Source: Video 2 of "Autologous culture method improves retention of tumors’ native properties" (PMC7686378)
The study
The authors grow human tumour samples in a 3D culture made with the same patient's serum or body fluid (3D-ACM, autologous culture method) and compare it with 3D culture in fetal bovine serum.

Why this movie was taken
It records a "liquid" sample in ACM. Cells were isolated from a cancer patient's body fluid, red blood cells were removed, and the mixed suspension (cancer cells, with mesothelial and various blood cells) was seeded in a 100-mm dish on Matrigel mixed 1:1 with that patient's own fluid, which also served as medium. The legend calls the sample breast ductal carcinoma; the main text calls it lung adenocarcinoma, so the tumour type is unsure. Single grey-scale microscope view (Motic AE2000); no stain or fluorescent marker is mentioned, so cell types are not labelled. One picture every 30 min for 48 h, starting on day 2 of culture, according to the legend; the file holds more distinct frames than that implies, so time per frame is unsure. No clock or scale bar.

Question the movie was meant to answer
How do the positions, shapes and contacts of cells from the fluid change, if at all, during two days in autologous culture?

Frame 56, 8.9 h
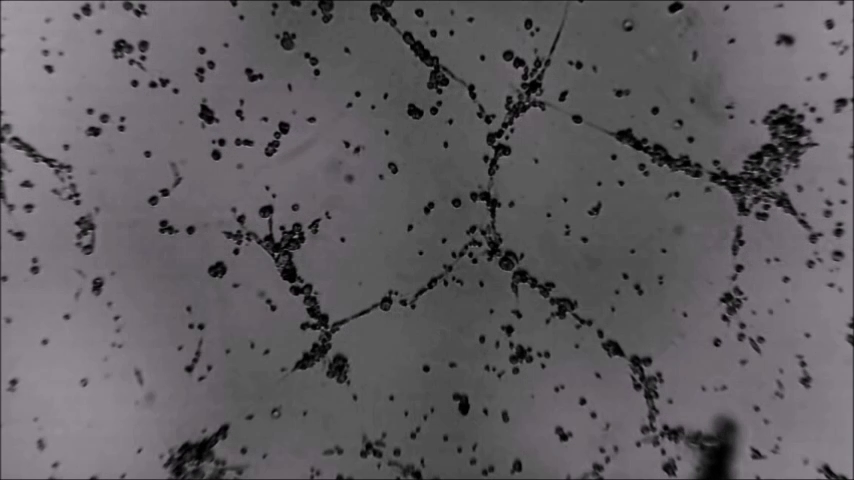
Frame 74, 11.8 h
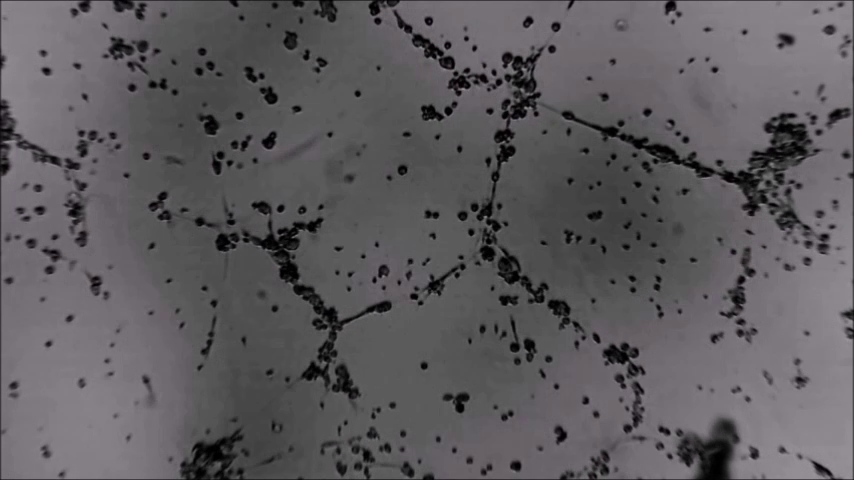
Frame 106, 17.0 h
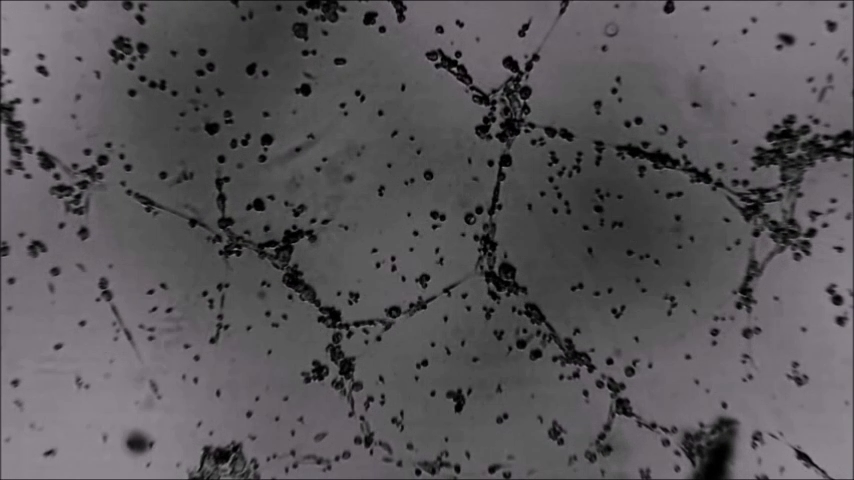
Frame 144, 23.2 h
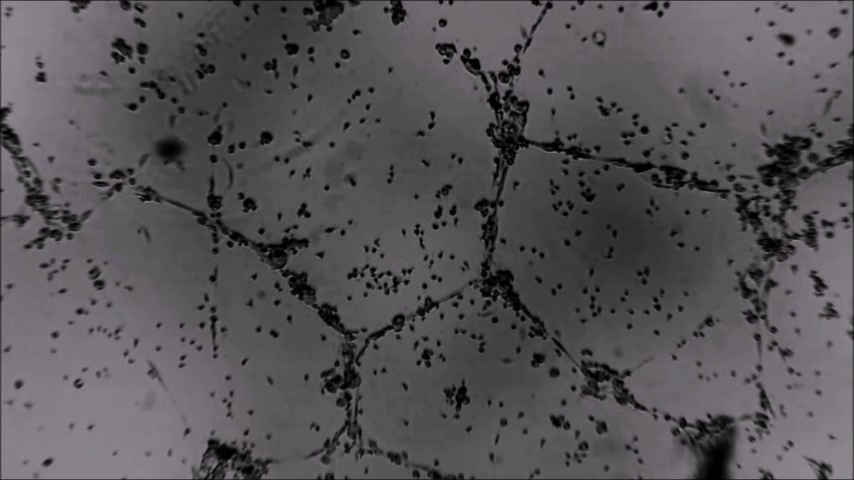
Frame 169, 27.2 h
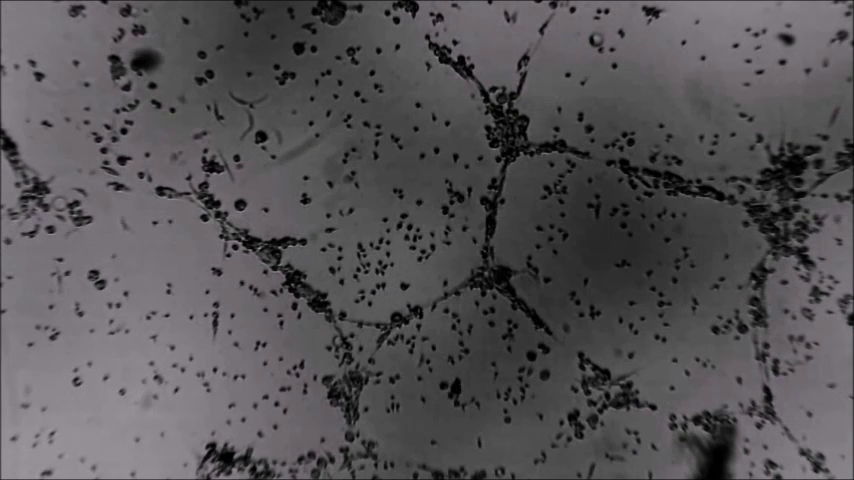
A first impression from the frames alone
One class of very small separate cells multiplies in the field while larger single cells and cords do not. Seen: very small dark cells are sparse early and fill every loop by the end (roughly eight- to ninefold by the earlier count), while larger round cells increase far less and the cords keep their bulk. Inference: one class is being added selectively. Lymphocyte expansion in autologous fluid, settling from the medium, emigration from clumps or gel, or budding of fragments would all fit. The background predicts mixed blood cells but not a selective rise. If this is proliferation, the patient's fluid supports immune cells as well as tumour cells, which would change how drug responses in such cultures are read.

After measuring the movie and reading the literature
Small roaming cells increase selectively between tumour cords
In one unlabelled culture of cells from a cancer patient's body fluid, small roaming cells that look like lymphocytes became five to six times more numerous while larger round cells did not, but whether they divided there or crawled in from cords and gel is not settled.

The fluid from a cancer patient carries tumour, mesothelial and blood cells, and this culture keeps all but the red cells. The movie was shown for its cords. Between them a second population does something the authors do not report.

First, what failed. If the small cells multiply, one cell should become two more often than two become one. It did so 39 times against 32, no clear excess. I then planted artificial divisions in the real pictures: the test recovered 38 of 192 when daughters stayed near and 8 of 192 when they moved as fast as the crowd. Slow divisions supplying the whole rise would have shown; fast-dispersing ones would not. Nor do small cells linger in pairs. Division is therefore possible, not demonstrated.

What is seen is solid. In 164 distinct pictures of one field, separate small objects rise 5.3- to 6.4-fold across three thresholds, while the same detector's larger objects fall to about 0.7. Cord area grows by about a third, and one intermediate area class rises 1.9-fold, so the selectivity is strong but not absolute. The first reader's eight- to nine-fold is too high. The count is almost flat for 30 pictures, then climbs. Absolute counts depend on focus and there is a modest step at frame 248, but degrading early and late frames equally (light blur or lower contrast) leaves about five-fold.

The small objects crawl, moving about a body length or more per picture in most cases, while larger ones mostly stay put. Small, round and roaming suggests lymphocytes, which the paper's ascites smear shows as small cells; no marker confirms it.

Where do they come from? Settling should fade rather than start after a lag, and added medium is filtered. Random entry should fill the rim first, but the centre doubles while the rim gains 13%, with the caveat that the rim is blurrier. That leaves division, about 45%, and emigration from cords or gel or gathering in the field, about 42%. Projected cord area does not shrink, but thickness is invisible.

The paper mentions lymphocytes but no increase (text; Figs 1-3, 5; Supplementary Figs 1-4, 6). The day-7 section of a breast-cancer fluid culture shows no obvious lymphocyte predominance. Effusion lymphocytes expand with IL-2; ascites fluid has been reported to inhibit lymphocytes. A selective rise without added cytokine is a new case of a known kind, in one sample without a control fluid movie. If it is general, which is untested, whole-well viability readings would partly report these cells. CD45/CD3 with EdU, z-stacks and imaging every few minutes would decide.

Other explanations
1. Emigration from cords, aggregates or gel, or gathering in this field: about 42%. FOR: cells crawl; the rise leads in the centre, where cords are; no division excess; one area count has the rim dipping 71 to 61 before rising. AGAINST: projected cord area grows 1.37x, though thickness is unseen; the strict detector shows no rim depletion (0.99-1.13x); rim later rises. Needed test: z-stacks and short-interval tracking, not possible here.
2. Random border influx: about 3%. AGAINST: centre first (rim is blurrier, so not conclusive).
3. Settling: about 4%. AGAINST: movie starts on day 2, lag then faster rise rather than fading; medium filtered 0.45 um. Faint out-of-focus small objects do rise 21 to 64 before falling to 33, a small pool against 210-1063 sharp.
4. Debris/fragments: about 3%. AGAINST: they crawl; loss of about 33 large rounds could supply only some 200-250 bodies by volume (inference).
5. Focus/contrast artefact as the main cause: about 2%. AGAINST: equal degradation keeps 5x; some of the fold value and the step at 248 may be optical.
6. Microbes: about 1%; rate and shape wrong.

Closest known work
Nearest: PMC2033388 (opened, passages): effusion mononuclear cells, 73% CD3+, proliferate with IL-2; IL-1beta alone does not expand them. Same: effusion lymphocytes can expand in culture. Differs: added cytokine, separated cells. Left as new: a timed selective rise of small motile cells among cords in undiluted autologous fluid with no added cytokine, cause untested.
PMC5796219 (opened, passages): ascites T cells fail to proliferate and acellular ascites inhibits lymphocytes; counts against division.
PMC8115017 (opened, passages): tumour cells proliferate in 100% pleural fluid; no immune counts in passages read.
PMC10097923 (opened, passages): smallest effusion cells are lymphocytes; expansion used IL-2 and CD3/CD28 beads.
PMC13235057 (opened, passages): autologous tumour-immune effusion cocultures with visible small mononuclear cells; effusion CD8+ and NK cells described as constrained by the fluid.
Not opened (abstracts/openings only): PMC12709480, PMC7503595, PMC13003542, PMC12784706.

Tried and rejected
A check returned no output and was rewritten. Division test: no excess (39 vs 32); spiked control shows it could see slow divisions but few fast ones, and almost none in the last window (5 of 144). Pair spacing: fewer close pairs than jittered; jitter may itself create overlaps the detector would merge, so this is weak. Exponential vs linear: mixed. Seeding-density mass balance not used, no scale bar. A large sphere around frames 110-141 that small cells gather round was not identified. My first version put division at about 60%; a check lowered it.

